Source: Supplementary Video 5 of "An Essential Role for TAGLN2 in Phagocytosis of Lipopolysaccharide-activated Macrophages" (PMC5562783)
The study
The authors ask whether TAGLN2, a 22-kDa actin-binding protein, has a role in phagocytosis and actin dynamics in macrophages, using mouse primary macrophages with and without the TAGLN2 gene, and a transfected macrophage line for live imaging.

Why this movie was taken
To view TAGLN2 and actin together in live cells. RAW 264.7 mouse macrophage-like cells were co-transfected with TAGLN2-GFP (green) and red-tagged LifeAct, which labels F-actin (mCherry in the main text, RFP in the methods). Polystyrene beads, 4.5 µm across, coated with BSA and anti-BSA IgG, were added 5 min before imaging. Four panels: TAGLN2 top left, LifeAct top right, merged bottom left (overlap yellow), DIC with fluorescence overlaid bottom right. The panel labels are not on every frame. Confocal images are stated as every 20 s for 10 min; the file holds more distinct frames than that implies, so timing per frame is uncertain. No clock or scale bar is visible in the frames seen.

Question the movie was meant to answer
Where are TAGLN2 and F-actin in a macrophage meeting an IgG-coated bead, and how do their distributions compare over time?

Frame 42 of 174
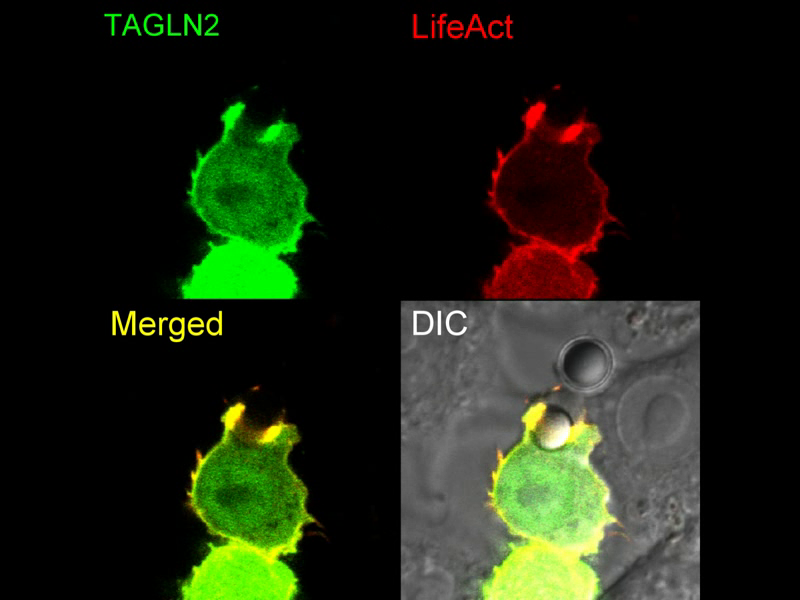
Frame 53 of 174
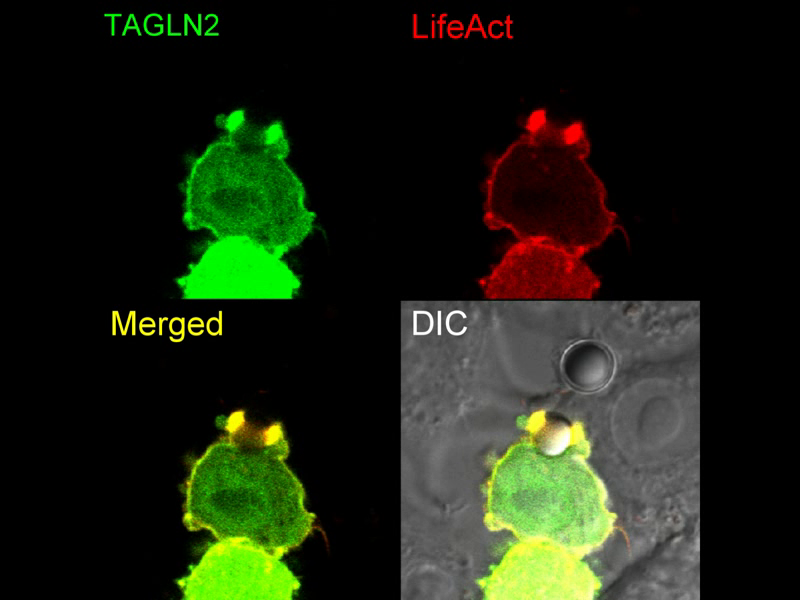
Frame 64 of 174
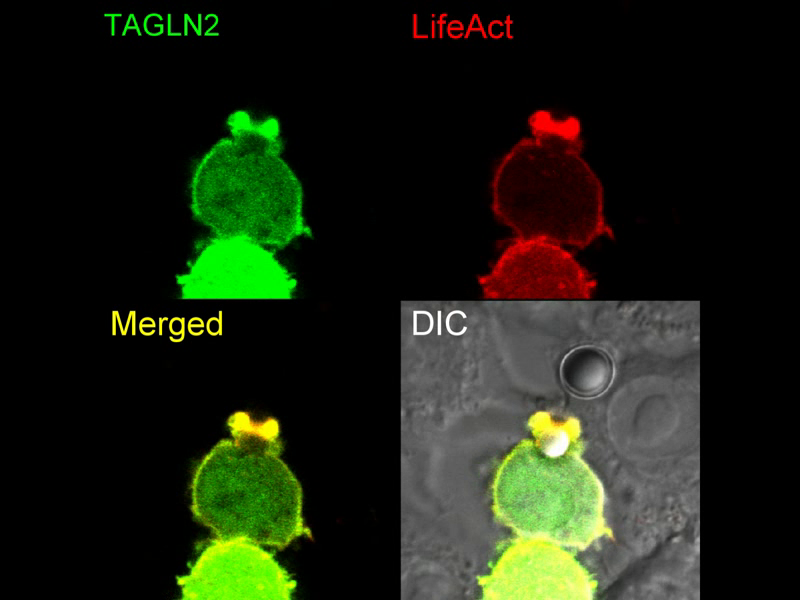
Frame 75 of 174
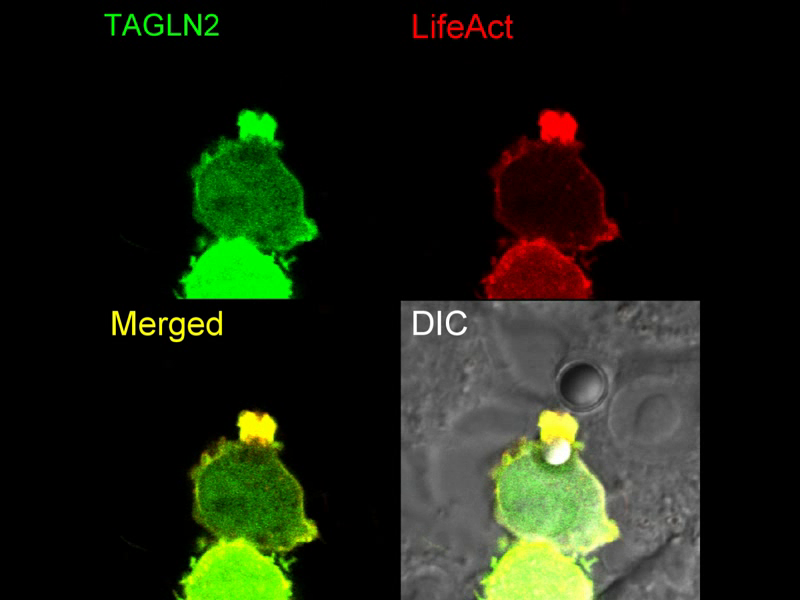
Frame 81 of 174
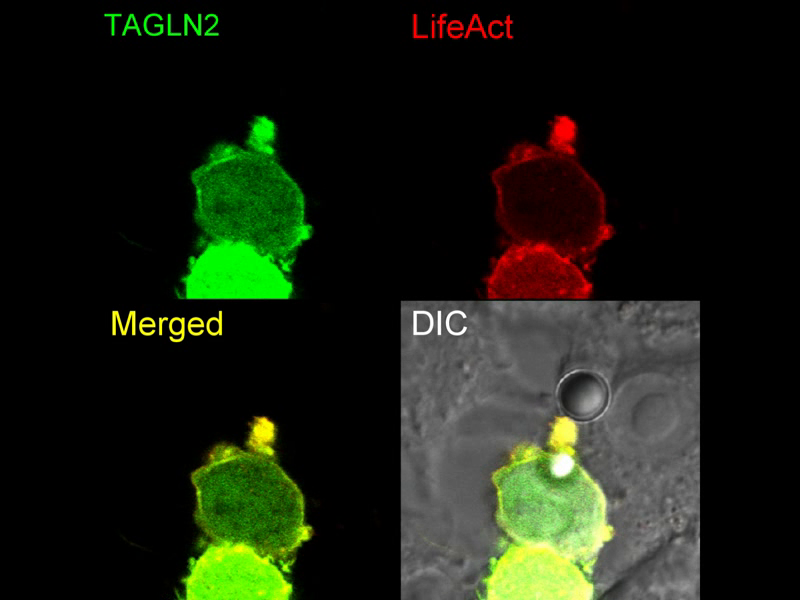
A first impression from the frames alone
F-actin joins across the closing cup before TAGLN2 reaches the same relative level. Seen: around frames 59-69 LifeAct is already joined across the two patches, while TAGLN2 still shows two lobes with a weaker middle. By about frames 75-79 TAGLN2 fills the cap. The notes put the bridge at about two thirds of the TAGLN2 expected for its LifeAct, until about frame 77. Known: TAGLN2 binds and can stabilise or bundle filaments, and late closure in other macrophages uses branched actin and then myosin. Inference: the closing actin may start as young or branched filaments that TAGLN2 loads onto later, so TAGLN2 could mark a maturing, stabilised stage. The patches may also simply carry TAGLN2 in as they merge. Bright pixels are close to saturation, and the red section may be thicker.

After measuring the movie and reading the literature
TAGLN2 and actin bridge the cup together
In the one bead-swallowing event filmed, actin seems to join across the closing cup before TAGLN2, but where the picture is not saturated the two signals rise together, and the apparent catch-up comes as the red display hits its ceiling.

A macrophage swallowing a bead raises an actin-rich cup whose rim closes over it. In one optical slice the rim is two bright lobes that merge as it shuts. The first reader saw red LifeAct joined while green TAGLN2 was still two lobes, and proposed that TAGLN2 loads onto actin later. There is one such event, in one cell. The decisive tests (unsaturated 3D imaging, volume marker, swapped colours, more beads) cannot be run on this file.

The appearance is real: a red bar and two green lobes at about frames 62-71, printed in Fig 3e at 300 s. Green per red is 0.61-0.68 in the bridge at frames 60-66, against 0.93-0.98 on the outward lobe edges at frames 58-62.

The timing is not supported. Among 81 distinct images, the gap is already at 0.58-0.74 at frames 45-49, before any bridge, and is 0.61-0.68 from frame 53 to 62 while both colours more than double. Crossing times differ by -0.31 to +0.07 image, with ROI extremes of -1.37 to +0.80, so only a delay shorter than about one image could hide there. A one-image delay imposed as a control lowers the ratio visibly.

The later catch-up follows red saturation: near-ceiling red pixels go from 9% at frame 62 to 100% at 73 while green climbs from 101 to 251. When I lowered the ceiling to 120, the ratio reached 0.85 at frame 62 and 1.00 at 64, instead of 0.62 and 0.73. Clipping alone can therefore make this catch-up.

Some results go the other way. The unclipped, fading cap is 0.93, 1.08, 0.83 and 0.74 at frames 83-90, mostly above the bridge. A few unclipped bridge pixels reach 0.81-0.96 at frames 68-71. A real rise hidden between frames 66 and 83 remains possible. A lateral-blur model explains only 101 of 166 red units.

Why the bead side is redder is untested. It is so from frame 34. Video S8, without beads, also has green-poor red zones in a macropinosome and outer ruffles. Out-of-focus actin and soluble TAGLN2 outside are inferred causes; a true inner layer poor in TAGLN2 is not excluded.

The source says 'similar kinetics' at very early stages. Its companion paper on TAGLN2 and Arp2/3 makes late loading plausible, but nothing here demonstrates it.

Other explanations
1) True late loading of TAGLN2 on young or branched actin (about 10%). For: cap ratio after closure mostly above the bridge; TAGLN2 blocks Arp2/3 branching in vitro. Against: flat ratio while both colours more than double, deficit before the bridge, no resolved lag. Cannot be decided at f66-81 (clipped).
2) Real spatial layer, bead-facing actin poorer in TAGLN2 (about 18%, may coexist with the main account). For: inner flank 0.68-0.75 vs outer 0.93-1.06 at f45-62; lateral blur insufficient. Against: similar green-poor zones without a bead in Video S8; no volume marker.
3) Channel misregistration: at most 0.4 px in the merged panel in six frames; rejected.
4) Lobes carrying both proteins in as they merge: lobe separation falls 44 to 26 px, f47-66; likely contributes and needs no lag.

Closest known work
Nearest: PMC5562783 (source, passages and figures opened): same movie, 'similar kinetics'; no closure order or ratio. PMC5883021 (passages opened): TAGLN2 blocks Arp2/3 branching in vitro; TG2_GFP strongly overlaps F-actin in COS-7 lamellipodia; no phagocytic cup timing in passages read. PMC8060441 (review, passages opened): TAGLN2 at the cup; no closure timing seen. PMC13142426 (preprint, passages opened): RAW cells form an actin ring and then a cap over the bead, Myo1e/f inside and NM2 outside; layering of actin binders, not TAGLN2. PMC8585483 (passages opened): Arp2/3 teeth and myosin-II in closure. Left as new: nothing supported; only an untested inner-outer TAGLN2 difference.

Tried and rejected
Channel offset. Lateral red blur: fails to reproduce the bridge. Weak-green cut-off: small positive intercept, not supported. ROI shifts: same flat ratio. Whole-protrusion G/R by intensity bin: mostly 0.8-1.0, too mixed to separate regions. Repeated frames removed. Bleaching not modelled; untested.

